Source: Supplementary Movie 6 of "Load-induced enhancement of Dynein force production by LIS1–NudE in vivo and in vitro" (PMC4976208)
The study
The authors use an optical trap as a controllable obstacle for lipid droplets carried along microtubules by kinesin and dynein in living COS1 cells. They follow how droplets behave under load and test what dynein regulators contribute.

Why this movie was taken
It is one of a set of example trapping recordings in COS1 cells; the caption mentions no knockdown, so the cells are presumably untreated. Imaging is differential interference contrast (DIC), with no fluorescent marker; in DIC a lipid droplet shows a light side and a dark side. An unmoving laser trap is placed over one moving droplet; the beam itself is not marked, and its exact position here is not stated. Single panel. The label "Minus Ends" marks the side towards microtubule minus ends, which lie towards the cell centre; plus ends point mainly to the periphery. The printed clock runs from 19:55:40.12 to 19:57:17.83, about 98 s. Scale bar 1 µm.

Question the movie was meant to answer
How does a lipid droplet held by a fixed optical trap move over time, and in which direction relative to the microtubule ends?

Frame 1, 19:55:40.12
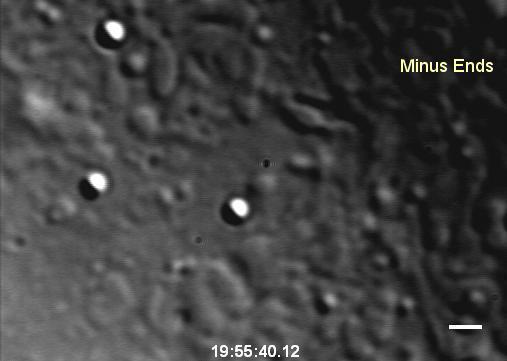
Lipid droplets in this COS1 cell are stores of neutral lipid wrapped in a phospholipid monolayer, and that surface carries the motors that move them. Kinesin pulls a droplet toward microtubule plus ends, mostly at the periphery, and dynein pulls toward the minus ends near the cell centre. Droplets in many cells carry both motors at once and reverse often, so net travel depends on which team is engaged and how long it holds on. Lipid refracts light more strongly than cytoplasm, which gives the droplets their stark light and dark sides here and also lets a laser hold them. The fixed trap acts as a spring: the farther motors drag the droplet from its centre, the harder it pulls back, so the movie probes whether they stall, let go, or persist and try again.

Three prominent droplets, each a little under 1 µm across, lie in the thinner-looking cytoplasm on the plus-end side of the label, while smaller droplets or vesicles and elongated organelles, probably including mitochondria, crowd toward the minus-end side. The droplet nearest the middle is the likely trapped one, with fairly clear cytoplasm around it. A single frame cannot show whether it is already held, or which motors are engaged.

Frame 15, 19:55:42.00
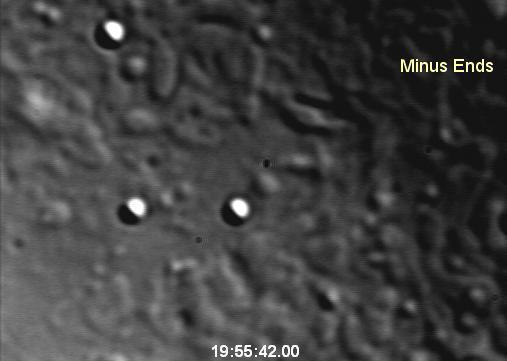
Motors are carrying the outermost of the three large droplets, the one farthest from the minus-end side, inward on a smooth path of about 1.4 µm in 1.9 s. Its speed averages roughly 0.7 µm/s, perhaps somewhat faster at the start, with no visible reversal. Passive diffusion would not give such a large droplet this sustained, one-way run, and wholesale cytoplasmic flow is unlikely because the other two large droplets stay put. The net direction is toward the minus-end side, so dynein is probably the engaged motor, although the track itself is invisible and a locally misoriented microtubule would let kinesin do the same.

The middle droplet's stillness fits a trap holding it, but also simple tethering or a motor pause, as the equally still third droplet shows. My earlier guess that the middle droplet is the trapped one is therefore less secure: the moving droplet could be the intended target, not yet captured. It shows no clear stall so far.

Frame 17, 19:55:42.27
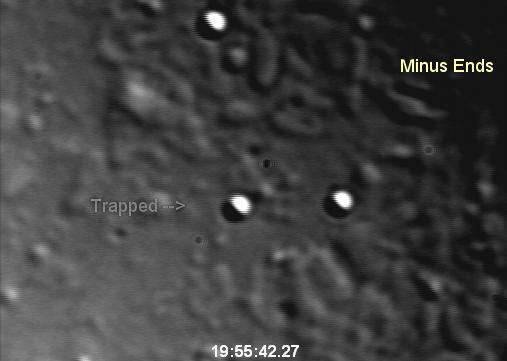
The droplet that had been running inward is now identified as the trapped one, so it meets the obstacle while motors were probably still engaged on it. Nearly all of the displacement in this 0.27 s is not transport: all three large droplets and the surrounding organelles shift together by about 3 µm. The microscope stage has evidently moved the cell, bringing this droplet to the spot the inner droplet occupied.

Corrected for that shift, the trapped droplet sits only 0.1–0.2 µm from where it was among its neighbours, mostly to one side. The laser tugging it off its path could do this, but motion blur during the shift could too. Its gap to the inner droplet barely closes, hinting that the run has slowed, though the interval is too brief to call a stall.

My first guess was wrong: the inner droplet moved with the cell, so it was not held, and its stillness reflects a pause or tethering.

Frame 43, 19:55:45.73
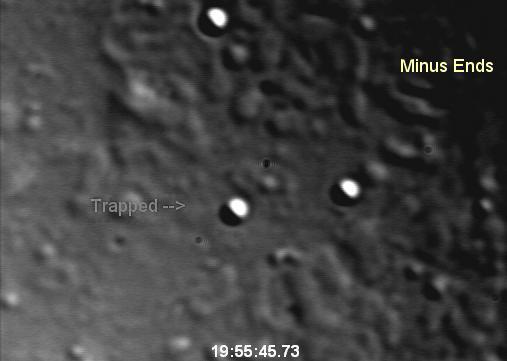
The trap now holds the captured droplet, and what follows looks like a first failed attempt to leave it. The droplet settles about 0.15 µm to the minus-end side of where it will come to rest, stays there for roughly a second, then snaps back within about 0.3 s, around 19:55:43.6–43.9, and remains there. Its surroundings do not shift with it, so this is not another stage movement. Dynein, pulling as it did during the inward run, probably stretched the trap spring, stalled, and let go. In this kind of experiment, droplets that fail to escape fall back rapidly to the trap centre (PMC6335402), so the resting place is probably close to that centre. Settling after capture could look similar.

Transport continues nearby, so the halt is local. The untrapped inner droplet creeps, then accelerates, covering about 0.4 µm, mostly sideways and partly inward, which weakens firm tethering and favours a pause. A small dark organelle runs nearly 2 µm, mostly sideways, through the cytoplasm between the large droplets, holding about 1 µm/s for over a second, as motors would drive it.

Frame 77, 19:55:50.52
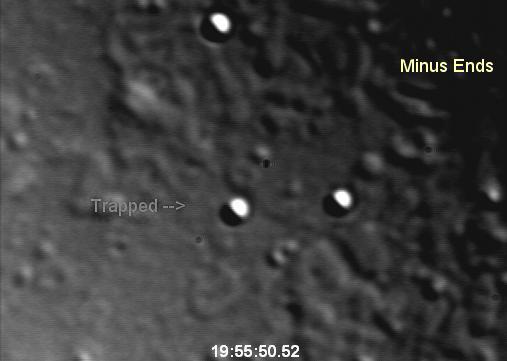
The trapped droplet stays quiet for almost 5 s, moving less than about 0.05 µm in any direction, so no motor team is making visible headway against the trap. Motors stalled under load should hold it displaced from the trap centre. It has instead rested where it settled after the slip back, which fits a droplet near the trap centre with its motors detached or idle. However, the centre is unmarked, so a steady balance of forces is not excluded.

The untrapped inner droplet undoes much of its recent inward movement. It shifts about 0.3 µm, largely sideways, within the first 0.8 s, then about 0.2 µm toward the plus-end side by 19:55:48.4, and stops. Kinesin engagement could explain this, as could recoil after dynein lets go or sideways motion of the microtubule itself; the short, bent path fits all three. The third large droplet creeps only about 0.2 µm, so quiet spells also occur without a trap, and immobility alone does not prove a stall.

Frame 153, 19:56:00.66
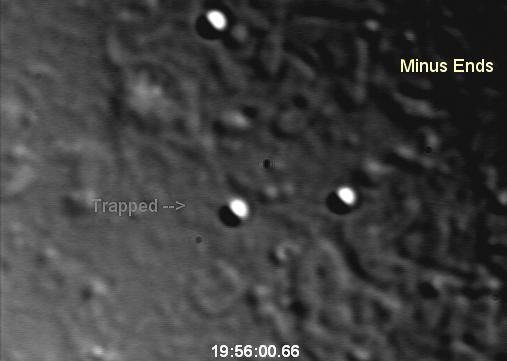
The trapped droplet makes no visible transport attempt over these 10 s, extending its quiet spell to about 17 s. It stays within about 0.05 µm of its resting place, without a lasting excursion toward either microtubule end, although a pull and release lasting under a second or so could be missed. Motors repeatedly pulling and letting go should stretch the trap and then let it recoil, so this steadiness strengthens the idea that the motors are disengaged or inactive. The laser may also be holding the droplet slightly off its track, so rebinding is harder; a balanced tug-of-war or cytoskeletal anchoring remains possible.

The cytoplasm is still active: a small vesicle appears to shift about 0.8 µm in the first 1.6 s into the space just inward of the trapped droplet, and organelles rearrange. The untrapped droplets, however, barely travel. The inner one steps about 0.1 µm inward around 19:55:54–55, and the third drifts a similar distance outward late on. The trap therefore cannot be credited with all of this immobility.

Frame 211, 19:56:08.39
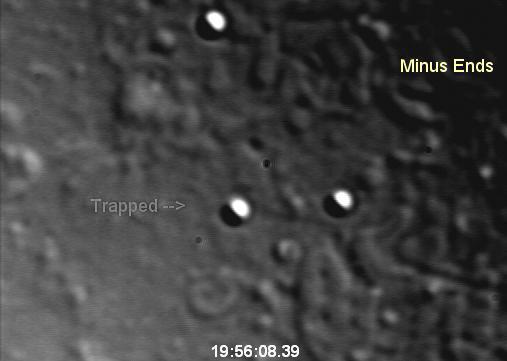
The trap is keeping its droplet stiller than the cell keeps the free ones. The trapped droplet stays within about 0.05 µm of its resting place, so the quiet spell now lasts about 24 s, with no visible lasting pull toward either microtubule end.

Meanwhile the inner droplet shifts outward about 0.15 µm by 19:56:03.3, returns by 19:56:04.4, and goes out again before shifting sideways. The third droplet makes a similar excursion of roughly 0.2–0.3 µm and comes back. Brief motor pulls could do this, but so could microtubules or surrounding organelles jostling the droplets, since neither travels on.

I earlier noted that untrapped droplets were nearly as still. This interval separates them better, suggesting that the trap suppresses such wandering, though local anchoring of the trapped droplet could also contribute. Its motors may be disengaged, or pulling too weakly or briefly to register. An elongated organelle nearby appears to creep toward the space between the droplets, so the cytoplasm remains active.

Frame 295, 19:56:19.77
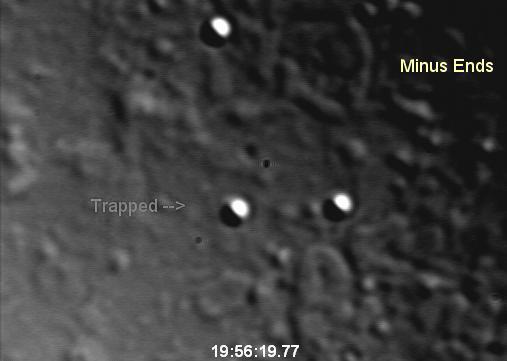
The trapped droplet still makes no visible headway toward either microtubule end. It stays within about 0.05 µm of its resting place, extending the quiet spell to roughly 36 s. A motor team that kept binding and pulling would have had many chances to stretch the trap over this time, so simple bad luck in rebinding looks less likely. Its motors are probably switched off, out of reach of a usable track, or pulling too weakly or briefly to show, though anchoring or balanced forces remain possible.

Free organelles keep shifting. The inner droplet edges about 0.15 µm inward by 19:56:14.0, then falls back past its starting point by the end, as either a brief dynein pull and release or jostling could produce. The third droplet drifts about 0.2 µm, largely sideways, mostly before 19:56:16, which fits movement of its track or surroundings better than a motor run. A small vesicle appears to travel about 0.5 µm from between the droplets to the inner one's flank within 2 s, then lingers there.

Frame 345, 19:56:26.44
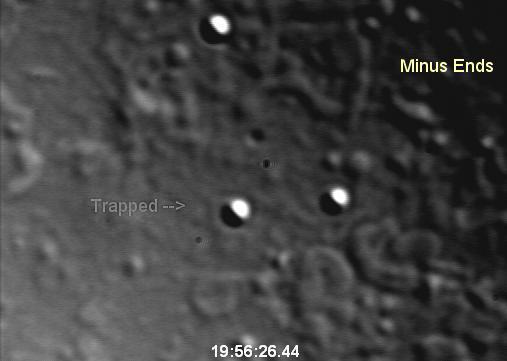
The trap keeps its droplet motionless while transport continues around it. The droplet stays within about 0.05 µm of its resting place, so the quiet spell reaches about 42 s with no visible pull toward either microtubule end.

A small vesicle, which had been lingering on the inner droplet's flank, now leaves. Between about 19:56:22 and 19:56:25 it skirts that droplet, covering roughly 1.4 µm at first near 0.6 µm/s, then slows beside another vesicle. This speed and directed path suggest a motor run, so some nearby tracks are probably usable. The route is largely sideways and only partly inward, leaving the motor uncertain. The trapped droplet's silence thus looks local, from its own motors or its access to a track, rather than a general shutdown.

The inner droplet creeps about 0.2 µm sideways, and a dark granule between the droplets drifts perhaps 0.4 µm in a similar direction. Their slow, similar movement fits shifting cytoplasm or tracks better than separate motor runs. An elongated organelle, possibly a mitochondrion, shows a clearer hooked shape nearby, though a focus change could reveal it.

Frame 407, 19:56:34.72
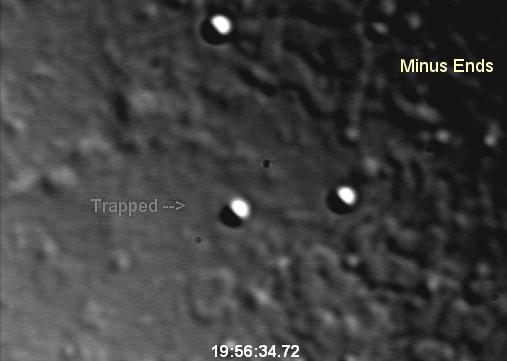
The trap still holds its droplet within about 0.05 µm of its resting place, now for roughly 50 s, with no lasting pull toward either microtubule end. Organelles all around it move, so a failure of local transport in general is an increasingly poor explanation. Inactive motors or poor track access fit better, although anchoring is still possible.

The dark granule that had been drifting sits almost still until about 19:56:30.5, then makes a clear motor run. It travels about 1 µm in 0.8 s, exceeding 1.5 µm/s at its fastest, mostly sideways and only partly inward, and stops against an elongated dark organelle where it becomes hard to distinguish. Such speed is well above that of the slow drifts around it and needs active transport. A bright vesicle moves more slowly, about 1.2 µm in 7 s, along the cleft between two looped organelles. Its curved route suggests a track running there, or confinement by the organelles.

The free inner droplet backs outward about 0.1 µm, then moves roughly 0.25 µm inward, fastest in the last 1.3 s. Dynein re-engaging could explain this; nearby organelle rearrangement could also push it.

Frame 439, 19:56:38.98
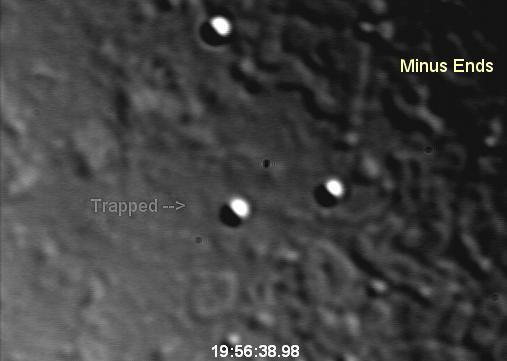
The trap still keeps its droplet within about 0.05 µm of its resting place, now for roughly 54 s, while nearby cargoes reverse direction freely. The bright vesicle in the cleft between the looped organelles first edges about 0.3 µm one way, then from about 19:56:36.0 to 19:56:37.7 runs back roughly 1.1 µm along the cleft before slowing. Its speed, averaging about 0.8 µm/s and peaking near 1.3 µm/s, and its retraced route favour motor transport on tracks there, and make confinement alone less sufficient. The run is oblique and follows the curve of the cleft, so neither motor can be named.

The free inner droplet undoes its recent inward movement. It holds still for about 0.8 s, steps outward and sideways by roughly 0.25 µm within half a second, then creeps to about 0.4 µm in total. Kinesin taking over could do this, as could dynein release followed by elastic recoil or a shifting microtubule; the quick step and slow tail do not separate them. The trapped droplet shows no matching jump, so the disturbance is local.

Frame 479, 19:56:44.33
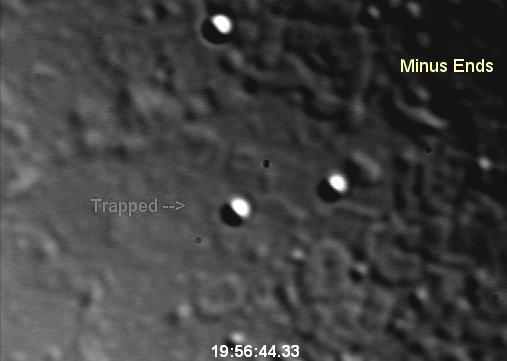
The trap still holds its droplet within about 0.05 µm of its resting place, so the quiet spell reaches roughly 60 s with no visible lasting pull toward either microtubule end. The free droplets also travel little. The inner one steps about 0.15 µm sideways, returns by 19:56:41.7, then creeps back the same way to finish roughly 0.2 µm from its start. Brief motor pulls or a flexing microtubule could do this, since no sustained run follows.

The bright vesicle in the cleft keeps moving along it, now about 0.8 µm in 4.5 s, partly outward. It is much slower than its last run, which suits intermittent motor engagement, drag from the crowded organelles, or being carried with them.

Deeper on the minus-end side, a bright elongated organelle bends, then gives way to separate bright spots around 19:56:40.9. One spot then moves about 0.8 µm, largely sideways. Fission is possible, but the organelle tilting out of focus could look the same.

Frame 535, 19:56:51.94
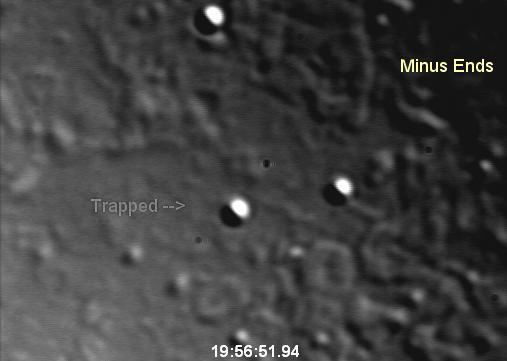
The trapped droplet makes a brief probable pull after more than a minute of quiet. At 19:56:47.80 it is displaced about 0.1 µm, inward and slightly sideways, and within about 0.3 s it is back at its resting place. The inner droplet does not jump with it, so this is not a stage movement. Dynein binding, stretching the trap a little and letting go would explain it, though it rests on one short excursion and a passing nudge is possible. Before and after, the droplet stays within about 0.05 µm of its resting place. My idea that its motors are switched off or out of reach now looks too strong.

Cargo traffic continues on both sides. The bright vesicle leaves the cleft between the looped organelles: it covers about 0.9 µm in the first 1.3 s, near 0.65 µm/s, then slows and settles beside another vesicle by about 19:56:48. On the plus-end side, a small vesicle appears to run inward about 1.5 µm after 19:56:48, briefly near 0.9 µm/s, as dynein would drive it. Another organelle creeps roughly 1.2 µm outward. Tracks near the trapped droplet therefore probably support both directions.

The inner droplet waits, then shifts about 0.2 µm inward and sideways; the third wanders nearly 0.4 µm, outward and sideways. Neither slow shift requires a motor run.

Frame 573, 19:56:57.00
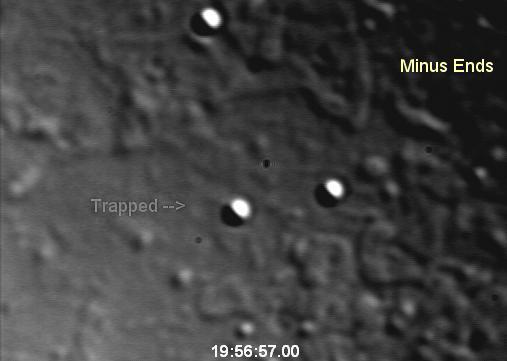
The trapped droplet pulls against the trap again, and this time holds on. Between about 19:56:53.1 and 19:56:53.7 it moves roughly 0.12 µm, inward and partly sideways, stays there until about 19:56:55.3, then is back at its resting place within about 0.3 s. Dynein engaging, stalling as the trap pulled back, and letting go would explain this move, two-second hold and abrupt return; rapid fall-back is how failed escapes look in such recordings (PMC6335402). The excursion points the same way as the brief one at 19:56:47.80 but lasts several times longer, so motor engagement is intermittent and may be becoming more persistent, although two events are few. The other large droplets also drift slightly sideways, but gradually and without the matching step and return, so a shared shift does not account for it.

The inner droplet ends about 0.3 µm outward, with half or more of that after 19:56:55.4, as its trapped neighbour returns. Kinesin engagement or a shifting track could drive this. The bright vesicle near the looped organelles dims but stays nearby, probably tilting out of focus rather than leaving.

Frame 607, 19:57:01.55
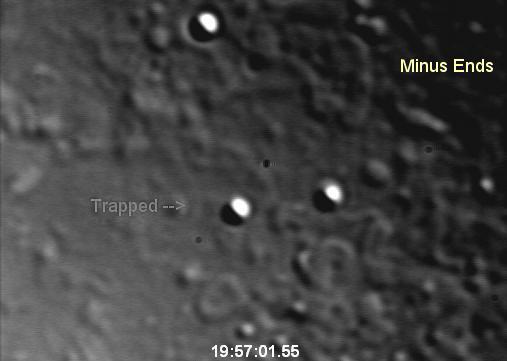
The trapped droplet falls silent again after its two-second pull. It stays within about 0.05 µm of its resting place for 4.5 s, with no further attempt visible. The two free droplets both drift about 0.15 µm sideways, probably with their surroundings or tracks, and the trap holds its droplet against this. Shared drift is therefore a weaker explanation for the earlier excursion, which favours a failed dynein attempt.

The inner droplet also edges outward, then from about 19:57:00.2 moves roughly 0.15 µm inward. The third steps about 0.2 µm outward in the last 0.8 s. These opposite movements suggest local forces: motors or flexing tracks.

On the minus-end side, a bright vesicle sits nearly still until about 19:56:59.9, then runs inward and sideways for roughly 0.85 µm in 1.6 s, peaking near 1 µm/s before slowing. Dynein probably drives it, so inward transport remains available nearby. A bright crescent reappears beside the looped organelle, supporting my view that the dimmed vesicle there had only left focus.

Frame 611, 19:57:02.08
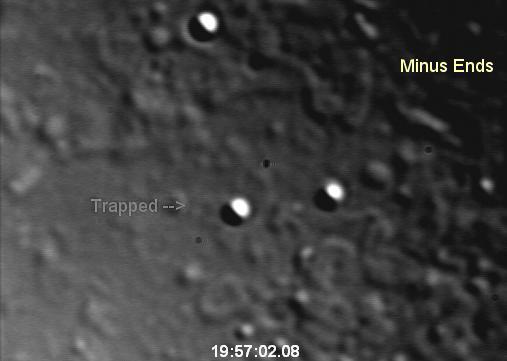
The trap still holds its droplet within about 0.05 µm of its resting place, with no new pull toward either microtubule end. Half a second is too short to weigh against the idea that its motors engage only occasionally, since its probable pulls have been seconds to a minute apart. The inner droplet edges less than 0.1 µm inward, extending its recent inward movement, but this is too small to identify a motor run.

Among the organelles deeper in the cell, three small bright vesicles shift about 0.2–0.3 µm, all in a similar, largely sideways direction. The one farthest inward and the one beside the looped organelle move mainly in the first half of the interval, and another below the loop mainly in the second. That staggered timing fits separate short motor steps, but the common direction also allows local shifting of cytoplasm or tracks. Organelle contrast changes too, so a slight focus change may contribute.

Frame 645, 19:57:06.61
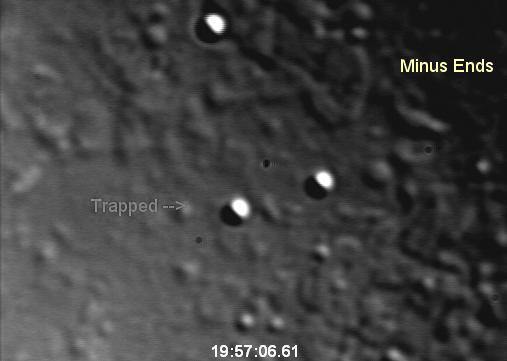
The trap still keeps its droplet within about 0.05 µm of its resting place, now about 11 s after the end of the two-second pull, and no further attempt is visible. By 19:57:04.5 a small elongated organelle appears just inward of it, having moved in or come into focus, but the trapped droplet does not respond.

The free inner droplet shifts about 0.45 µm overall. It steps roughly 0.2 µm sideways in the first 0.8 s, then creeps further sideways and increasingly outward. The third droplet steps about 0.3 µm in the first second, mainly inward and partly in the opposite sideways direction, then largely keeps its inward gain. These differing steps argue against uniform cytoplasmic flow, but flexing tracks could produce them as easily as motors.

The bright vesicle beside the looped organelle creeps about 0.5 µm inward, too slowly to identify dynein. The vesicle below the loop keeps moving in its earlier direction, about 0.4 µm in half a second, then fades from about 19:57:02.6 as it reaches the loop. Its speed, near 0.8 µm/s, suits a motor run, and tilting out of focus probably explains the fading.

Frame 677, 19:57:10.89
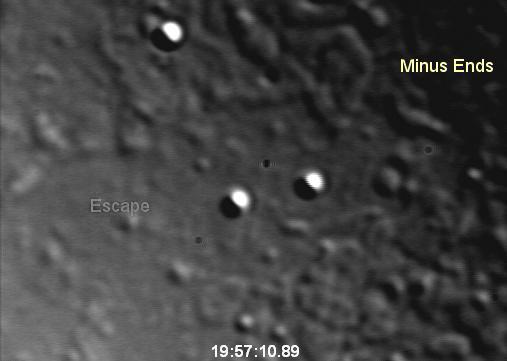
The trapped droplet begins the largest displacement since its capture, after about 85 s of holding, and the authors' label changes to "Escape". From about 19:57:07.6 it creeps off its resting place, at first inward and sideways as in its earlier failed pulls, then purely sideways, faster in the last second or so, reaching roughly 0.25 µm. Unlike those pulls, it does not fall back: more than three seconds after setting off it is still climbing the side of the trap. Motors are probably engaging more persistently than before. With the inward part lost again, neither dynein nor kinesin can be named from this interval alone, and a moving track could also help drag it.

The small elongated organelle just inward of it moves about 0.8 µm away from about 19:57:07.1, within half a second of the start of the creep. Removal of an obstruction is possible, but this could be coincidence.

The third droplet, long restless, runs about 1.3 µm outward from just before 19:57:08, at 0.6–0.8 µm/s over its first second, as kinesin would drive it. The inner droplet creeps about 0.3 µm outward. Their different speeds argue against a stage shift.

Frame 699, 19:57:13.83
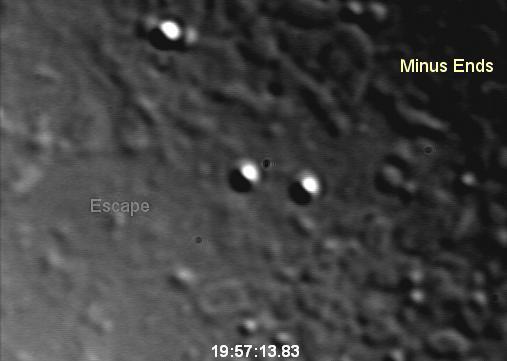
The trapped droplet now breaks out of its hold, in a direction that favours dynein. For about the first second it barely moves, as motors held near stall at the displaced position might do. From around 19:57:12 it runs roughly 0.75 µm, reaching about 0.7 µm/s before slowing after 19:57:13. That peak matches its inward speed before capture. The run is oblique, sideways but with a clear component toward the minus-end side, so dynein is the likelier motor; kinesin on a misoriented track is still possible.

An optical trap's pull weakens once a droplet is dragged beyond roughly its own radius, so motors that pass that point should speed up much as seen here. My idea that this droplet engages only weakly no longer holds; a delayed build-up of active motors or a newly reached track fits better.

The inner droplet drifts about 0.15 µm outward early, then stops, and the third ends its run and stays nearly still. Stage or bulk cytoplasmic movement therefore cannot explain the escape.

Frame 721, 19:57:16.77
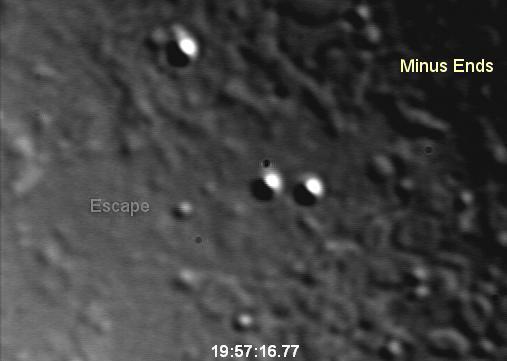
The escaped droplet makes a second run, now mostly toward the minus-end side, which strengthens the case for dynein. It pauses until about 19:57:14.6, moves roughly 0.4 µm in the next second, then covers another 0.2 µm more slowly. Having gone well beyond its own radius from its resting place, it should feel little of the trap, so the pause and slower finish probably reflect motor switching or drag. Crowding is also possible, because it closes on the inner droplet, which shifts only about 0.1 µm inward.

The third droplet, which had recently run outward, turns back. It drifts sideways, then moves inward from about 19:57:15.2, briefly near 0.7 µm/s, leaving small vesicles that flanked it. Farther out, another small vesicle apparently travels about 1.8 µm inward. Nearby elongated organelles barely move, so bulk flow is unlikely. Several cargoes going inward together could mean dynein is locally favoured, but coincidence would suffice.

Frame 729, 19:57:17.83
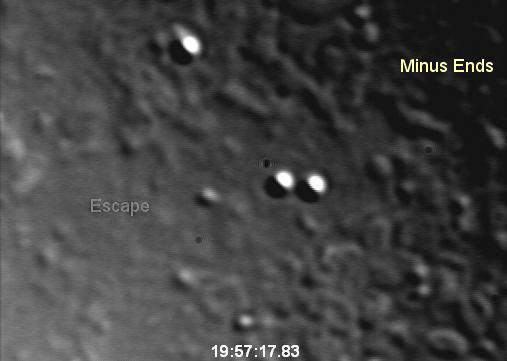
The escaped droplet keeps heading toward the minus ends, so dynein is the best explanation for its exit. It covers roughly 0.4 µm in 1.1 s at a fairly even pace, about half its speed before capture. The inner droplet moves inward only about 0.1 µm, so the gap nearly closes without visible fusion. Crowding may slow the escaped droplet, but has not stopped it.

A small vesicle farther out also runs about 0.8 µm inward and sideways, somewhat faster in the second half. The third droplet creeps only about 0.1 µm inward, so inward transport is shared but uneven, as separately powered cargoes would be.

Overall, the trap held this droplet for about 85 s. It pulled and fell back at capture, lay quiet for over a minute, then made a brief and a two-second pull before a slow, unbroken displacement became an inward escape. That lengthening fits force adaptation, in which dynein-driven droplets in untreated COS1 cells pull harder and longer at successive attempts (PMC6335402), but late access to a track could also explain it. The movie cannot separate these, identify the motor directly or confirm that the beam's strength stayed constant.

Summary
Lipid droplets are carried along microtubules by dynein, mainly inward, and kinesin, mainly outward, while an optical trap resists like a spring. From 19:55:40.12 to 19:55:42.00 the outermost large droplet ran inward at about 0.75 µm/s, probably driven by dynein. The stage then repositioned the cell, and the trap held this droplet. It stayed about 0.15 µm inward of its resting place for roughly a second, snapped back near 19:55:43.7, and then lay within about 0.05 µm of rest for over a minute. Vesicles and organelles kept moving nearby, so transport had not shut down generally. A brief probable pull of 0.1 µm followed at 19:56:47.80, then one of about 0.12 µm that began around 19:56:53.1, held until 19:56:55.3 and fell back within about 0.3 s. From about 19:57:07.6 the droplet crept off, mainly sideways, without falling back. From 19:57:12 it ran obliquely inward and escaped, peaking near 0.7 µm/s. It kept moving inward in bouts until 19:57:17.83, nearly reaching the inner droplet. Growing dynein persistence under load, or late access to a track, could explain this late success.

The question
The trapped droplet was mostly still for about 85 s, made a few small inward excursions that fell back, then escaped toward the minus-end side. The movie answers this partly. The time course is clear: the held position is nearly the same at 19:56:00.66, 19:56:38.98 and 19:57:02.08, whereas by 19:57:17.83 the droplet lies about 1.6 µm away, inward and sideways. The direction of escape is fairly clear, although the displacement at 19:57:10.89 was almost purely sideways. Dynein is the best explanation but is inferred, because neither motors nor tracks are visible. The beam's centre and strength are also unmarked, so force, true stalling and a weakened trap cannot be judged.

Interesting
First, after a long silence the droplet made excursions that lasted longer each time: under about half a second, then two seconds, then the unbroken creep that led to escape. In untreated COS1 cells, dynein-driven droplets held under load pull harder and longer at successive attempts, a force adaptation needing NudEL and LIS1 (PMC6335402). The pull at capture, held about a second, and the minute of quiet do not fit a simple steady climb, and a usable track might have arrived late. Confidence is high in the two-second pull and the escape, moderate in the brief pull, low in the cause. A calibrated trap with fast position detection, many repeats, and labelled dynein and microtubules would test this.

Second, a small elongated organelle just inward of the droplet left from about 19:57:07.1, within half a second of the start of the creep. It may have blocked the path or moved the droplet's track. Confidence is low in any link, since this happened once. Imaging organelles and microtubules together across many escapes would test for it.

Third, the inner droplet, never trapped, shifted outward by roughly 0.6 µm between 19:57:02.08 and 19:57:17.83, so the two droplets converged from opposite sides without visible fusion. They might share a track or contact site, or have met by chance. Confidence is moderate in the convergence, low in any interaction. Longer imaging with labelled microtubules and a droplet-surface protein would show whether they bind, pass or fuse.

